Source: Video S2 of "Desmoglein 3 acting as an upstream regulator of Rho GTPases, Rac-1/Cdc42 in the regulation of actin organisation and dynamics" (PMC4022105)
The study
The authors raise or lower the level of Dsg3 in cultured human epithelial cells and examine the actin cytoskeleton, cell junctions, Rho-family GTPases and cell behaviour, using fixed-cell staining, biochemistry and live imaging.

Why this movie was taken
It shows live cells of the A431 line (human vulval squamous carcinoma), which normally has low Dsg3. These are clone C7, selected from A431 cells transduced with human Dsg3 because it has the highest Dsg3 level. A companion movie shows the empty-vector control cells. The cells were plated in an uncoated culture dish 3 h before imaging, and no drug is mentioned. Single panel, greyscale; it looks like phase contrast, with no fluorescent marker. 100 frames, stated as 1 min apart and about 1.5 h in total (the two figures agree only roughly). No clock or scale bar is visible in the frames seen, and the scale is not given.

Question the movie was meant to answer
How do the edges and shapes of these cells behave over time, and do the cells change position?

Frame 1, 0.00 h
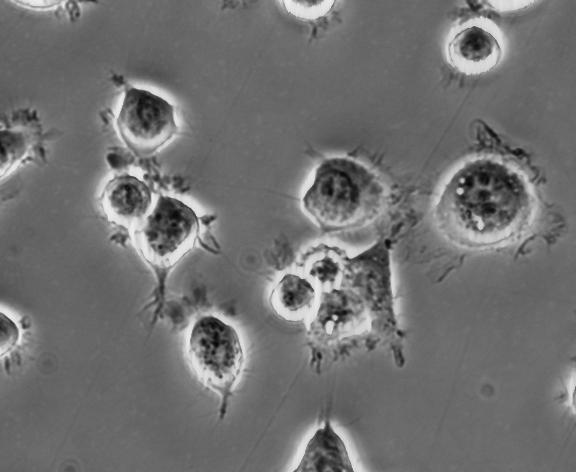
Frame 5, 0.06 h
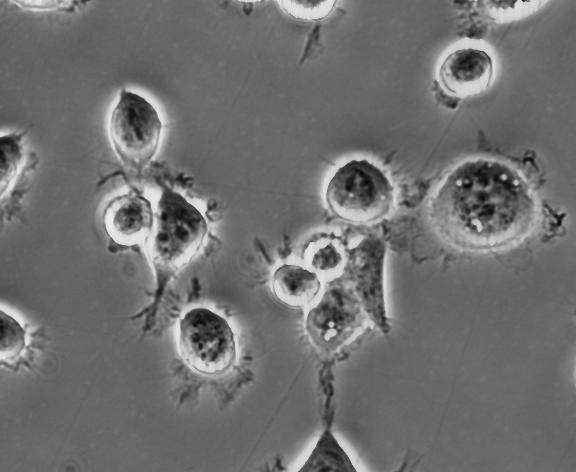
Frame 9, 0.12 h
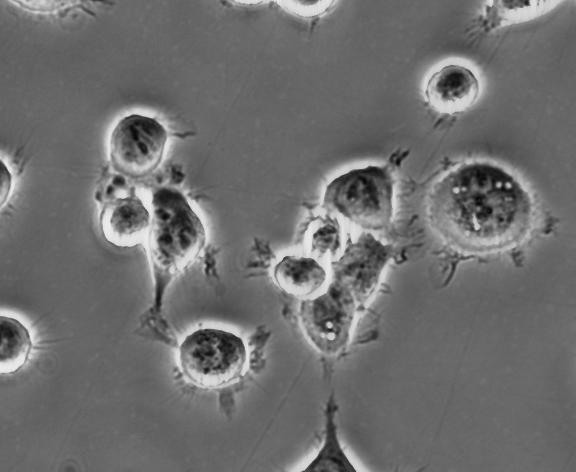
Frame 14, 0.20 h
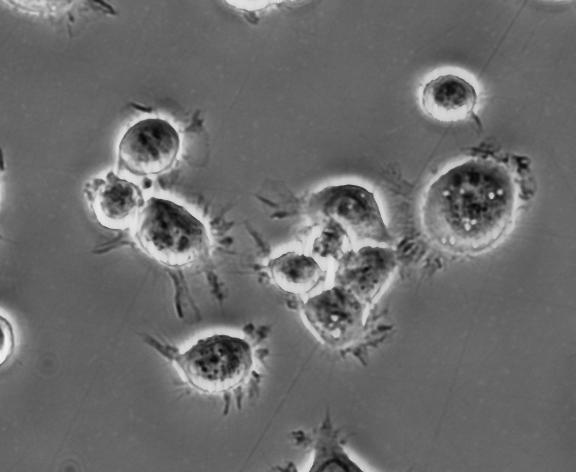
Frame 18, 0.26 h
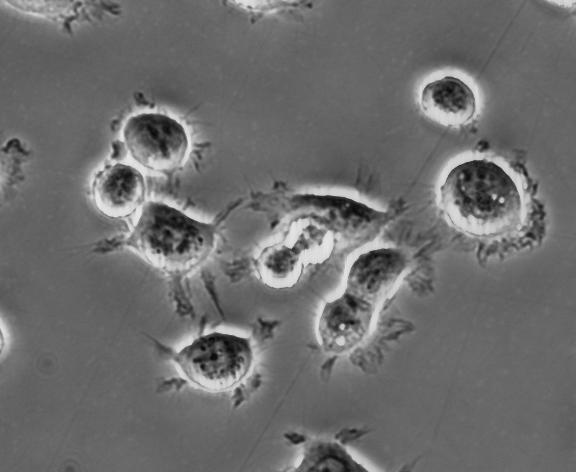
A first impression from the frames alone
Ruffles of the broad cell seem to travel repeatedly around its perimeter in one direction. Seen: the notes log each ruffle site separately, but in order they form a sequence. Ruffles lie at the top or upper right at 0.00-0.03 h, on the right at 0.08 h and at the right and lower edge at 0.12 h. They return to the upper right at 0.20 h, then right at 0.24 h, lower right at 0.26 h and bottom at 0.33-0.38 h. They are upper right again at 0.41-0.47 h, right to lower right at 0.50-0.53 h and bottom at about 0.61 h. They restart at the top at 0.68 h and are on the right to lower right by 0.73-0.80 h. Later they go from the upper edge at 0.98-1.06 h to the lower right at 1.08-1.11 h. Each sweep runs clockwise as displayed, with restarts roughly 0.2-0.3 h apart. Known: lateral actin and membrane waves run along the edges of spreading cells. Inference: a self-propagating actin wave would explain strong ruffling with almost no net displacement, because its thrust averages out around the cell. Limits: one cell, sampled sheets, some frames with two ruffle sites (0.76 h returns to the upper right), and contacts on the left side that may suppress ruffles there.

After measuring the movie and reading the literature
Ruffles circle round a cell like a lighthouse
In one rounded cancer cell, the patch of ruffling edge ran round the whole rim in one direction about every 17 minutes for over an hour without the cell interior turning; of seven cells measured, one other, in the control movie, did the same in the opposite direction for about two turns.

What is not tested comes first. Nothing in this phase-contrast movie labels actin, Rac1 or PI3K, so the driver is inferred, and two rotating cells out of seven measured give no frequency and no Dsg3 effect.

A cell that spreads without choosing a front usually ruffles here and there. The broad cell of the high-Dsg3 clone C7 is more orderly. In every-frame strips its ruffles sit at the upper right in frames 13-14, on the right by 17, along the lower edge by 20-23, on the left by 24-26, back over the top by 27-29, and round again. An angle-time kymograph shows continuous slanted bands: 3.6 clockwise turns in frames 1-75, one turn in about 17.6 frames. The direction score is 0.43; shifting sectors independently in time never exceeded 0.21. A second pipeline agreed. The first reader's direction and period are right, but the 'restarts' are passages through the contacted left side.

The interior does not turn with the ruffle: about 3 degrees against 300. Rotation is lost after frame 75, when a neighbour presses on the cell, and some frames are faint or have two sites.

In the vector control, one of four cells (A) circles the other way in frames 26-60. Because I picked that window after looking, I scanned all windows: 0.36 observed, 0.23 the largest of 300 nulls. The same cell is weakly clockwise before and undirected after. Two other C7 cells and three controls show no sustained rotation, although control C is borderline. So rotation is occasional, of either sense, and does not require extra Dsg3.

Does the push average out? A tracker using only the cell interior finds the broad cell's body looping clockwise in 73 of 74 steps, four turns, radius 3.3 px, more than any of 1000 step-shuffles. Body and ruffle rotate together, but the lock is only modestly tighter than any two signals turning at that rate (R 0.60 against a maximum of 0.54; 0.55 against 0.56 with wider detrending). Which leads is unresolved.

The paper describes 'non-directionally protrusive activity throughout the whole cell perimeter'. Its Video S2 stills show this cell at 0-20 min without comment on rotation, and Fig. 6C measures short edge kymographs. Figs 1-4 were not opened.

Lateral membrane waves are known in microglia, PIP3 waves rotate in Dictyostelium, and GTPase models give spirals. What is left as new is repeated full-rim ruffle rotation in two A431 cells. The next test is rim kymographs of many isolated C7 and vector cells, with Lifeact and Rac1 or PI3K inhibition.

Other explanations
1. Independent ruffles read as a sequence. Against: nulls keeping each sector's time course reach 0.209, observed 0.427. About 2%.
2. Whole-cell spinning carries the ruffles. Against: interior turns about 3 deg in 15 frames. Under 1%.
3. Drift, halo or tracking artefact. Against: sampled shifts about 1 px; same analysis gives no direction in the small and lower-left C7 cells (z -1.0, -1.4) and the opposite direction in control A; visible by eye; interior and ring centres agree, r 0.97-0.98. About 1%.
4. Body motion comes first and ruffles follow it. For: body loops at the same rate and their order is not resolved. About 10%, not excluded by this movie.
5. Neighbour contacts relay the protrusions. For: rotation ends when a neighbour presses on the left side. Against: the wave crosses the free right side. About 5%.
6. Dsg3-specific behaviour. Against: control A. Necessity of extra Dsg3 is excluded; an effect on frequency is untested (1 of 3 against 1 of 4).

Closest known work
Nearest opened:
- PMC6705860 (opened): microglia peripheral ruffles, called essentially lateral membrane waves, period about 6 s on part of the leading edge, biasing turns. Same: lateral edge waves. Differs: cell type, timescale, no sustained full-rim rotation in the passages read. It cites Dobereiner et al. 2006 (lateral membrane waves as a universal pattern), which I did not open and which may be closer.
- PMC8479871 (opened): Dictyostelium with actin polymerization inhibited; PIP3 waves rotate and switch from clockwise to anticlockwise. Same: rotation in both senses. Differs: signalling marker, amoeba, no ruffles.
Others opened:
- PMC7929972: GTPase-actin models with spiral waves deforming the edge; theory.
- PMC3080874: model of laterally shifting membrane waves.
- PMC7380942: Rac1/RhoA waves from front to rear.
- PMC6799977, PMC5762918, PMC4029798: no rim rotation in the passages found.
Left as new: a repeated full-rim ruffle rotation in two A431 cells, of opposite sense, about 14-18 min per turn, with the body looping at the same rate (looping measured in the broad cell only).

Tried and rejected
- Kymograph with a plain darkness threshold: a fixed stripe from uneven background hid direction; replaced.
- Ring-brightness tracking of other cells failed; an earlier run gave no output. Segmentation used instead.
- First segmentation run kept static background and gave weak scores: control A -0.086 (z -2.8), others z -1.2 to 1.7.
- Control C (z 3.0, mode-1 +3.6 turns) not counted: no steady diagonal. Counting it would make 3 of 7.
- Control B (z 1.3), control D after mitosis (z 1.3), small C7 cell (z -1.0), lower-left C7 cell (z -1.4, tracked in 51 frames only): no sustained rotation.
- Always clockwise, or requiring extra Dsg3: rejected by control A.
- Tight phase locking of body and ruffle: weakened by the same-direction null.

